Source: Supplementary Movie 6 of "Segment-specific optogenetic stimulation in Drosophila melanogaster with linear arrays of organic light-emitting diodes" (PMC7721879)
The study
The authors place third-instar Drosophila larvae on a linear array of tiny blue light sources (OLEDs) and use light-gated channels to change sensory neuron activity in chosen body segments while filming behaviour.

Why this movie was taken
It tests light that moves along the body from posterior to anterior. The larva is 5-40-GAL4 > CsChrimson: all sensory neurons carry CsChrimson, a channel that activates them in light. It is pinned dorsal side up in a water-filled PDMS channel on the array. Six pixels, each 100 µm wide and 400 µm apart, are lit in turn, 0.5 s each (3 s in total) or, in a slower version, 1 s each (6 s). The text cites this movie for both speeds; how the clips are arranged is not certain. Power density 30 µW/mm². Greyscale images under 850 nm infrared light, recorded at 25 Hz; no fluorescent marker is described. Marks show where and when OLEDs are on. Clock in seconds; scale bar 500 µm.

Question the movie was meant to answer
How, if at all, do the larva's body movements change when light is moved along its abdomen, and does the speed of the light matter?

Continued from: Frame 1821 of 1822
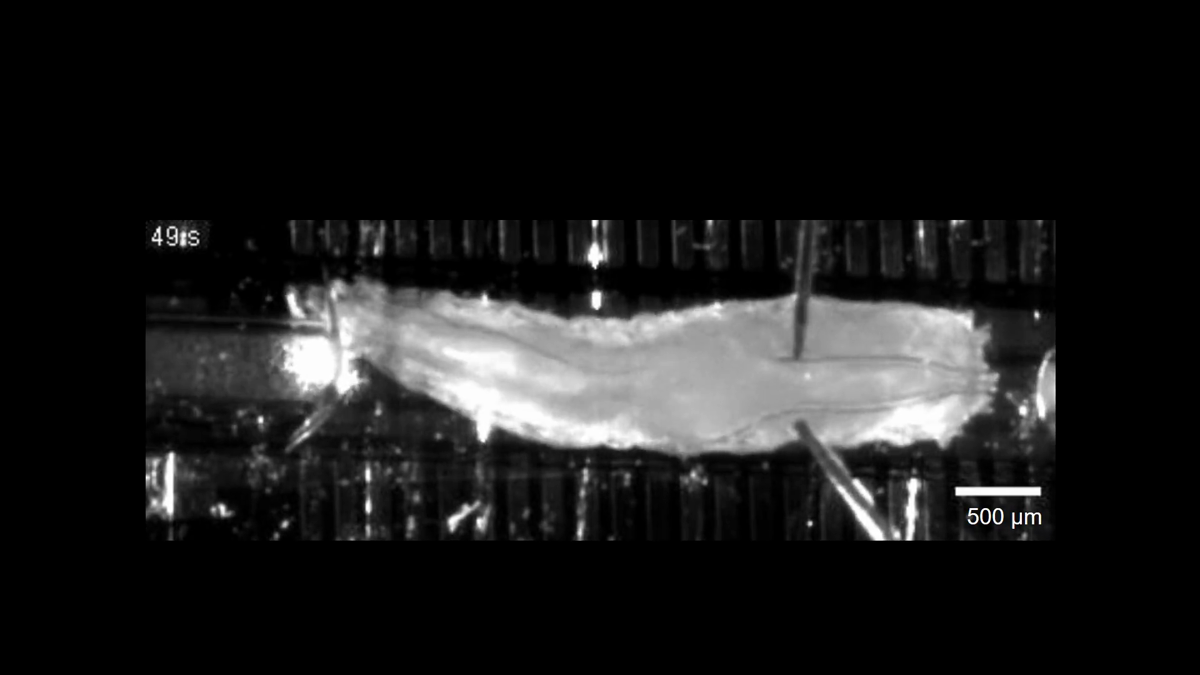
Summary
A larva crawls when central circuits pass muscle contraction from segment to segment, guided by sensory feedback. Here light opens CsChrimson in the sensory neurons, sending a false sensory wave from tail toward head.

In the fast trials (light about 10–13 s and 20–23 s), the larva went from near-stillness to a shallow contraction that moved headward close to the light, then quietened. In the first trial the front half also swung aside and stayed there; the second response was weaker. In the first slow trial (clock restarted; light about 10–16 s), the tail contracted within about 0.25 s. Bunching moved into the mid-body, paused as the light caught up, then ran into the head by 14 s. Contraction next moved tailward, and the tail drew in by 18 s, after the light.

In the second slow trial (about 40–46 s), the tail contracted by about 240 µm and a wave ran headward ahead of the light. Two more forward waves crossed the front two-thirds about 2.5 s apart, and a fourth began with a 400 µm tail contraction at 47–48 s. Intersegmental circuits probably carried these waves, since they outran or outlasted the light.

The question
Yes, moving light changes movement: stillness before each stimulus gave way to contraction waves (frames 457, 881, 1073–1189, 1569–1769). In the fast trials contraction roughly followed the light, most clearly in the first. In the slow trials it did not stay in step: frame 1129 shows mid-body bunching well ahead of the light.

Fast light gave one weak forward contraction per trial; slow light gave stronger and longer responses. Each speed has only two trials, so an effect of speed is suggested, not shown. The authors' forward-to-backward reversal is supported (frames 1077–1309), although the tailward passage is faint just before the posterior pins. Their fast forward waves are supported too (frames 1553–1821), but the middle two began in the mid-body rather than at the tail.

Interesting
First, forward waves repeated about every 2.5 s in the last trial, though the light made only one pass, and continued for about 3 s after it. Free larvae take about 1 s per stride [PMC9199175]. Light may switch on a rhythm that pinning slows. I am fairly sure of the waves, not the cause. Imaging motor neuron calcium while varying light duration, with larvae lacking functional CsChrimson as controls, would help.

Second, the first slow trial's forward wave paused in the mid-body as the light reached it, then ran on and reversed. A related recording from this study shows a wave held at a single lit segment. Local sensory drive may detain a wave by acting on inhibitory circuits, but one pause could be chance. Lighting one segment at set phases of a wave while recording motor neurons would test it.

Third, the same slow sequence gave a reversal once and repeated forward waves once, and the tail was already curved at 38 s (frame 1465), straightening after light began. Prior muscle tone or circuit state may bias wave direction. This is a guess from two trials, probably in one larva. Many repeats triggered at measured postures, with reversed and shuffled light orders, would test it.

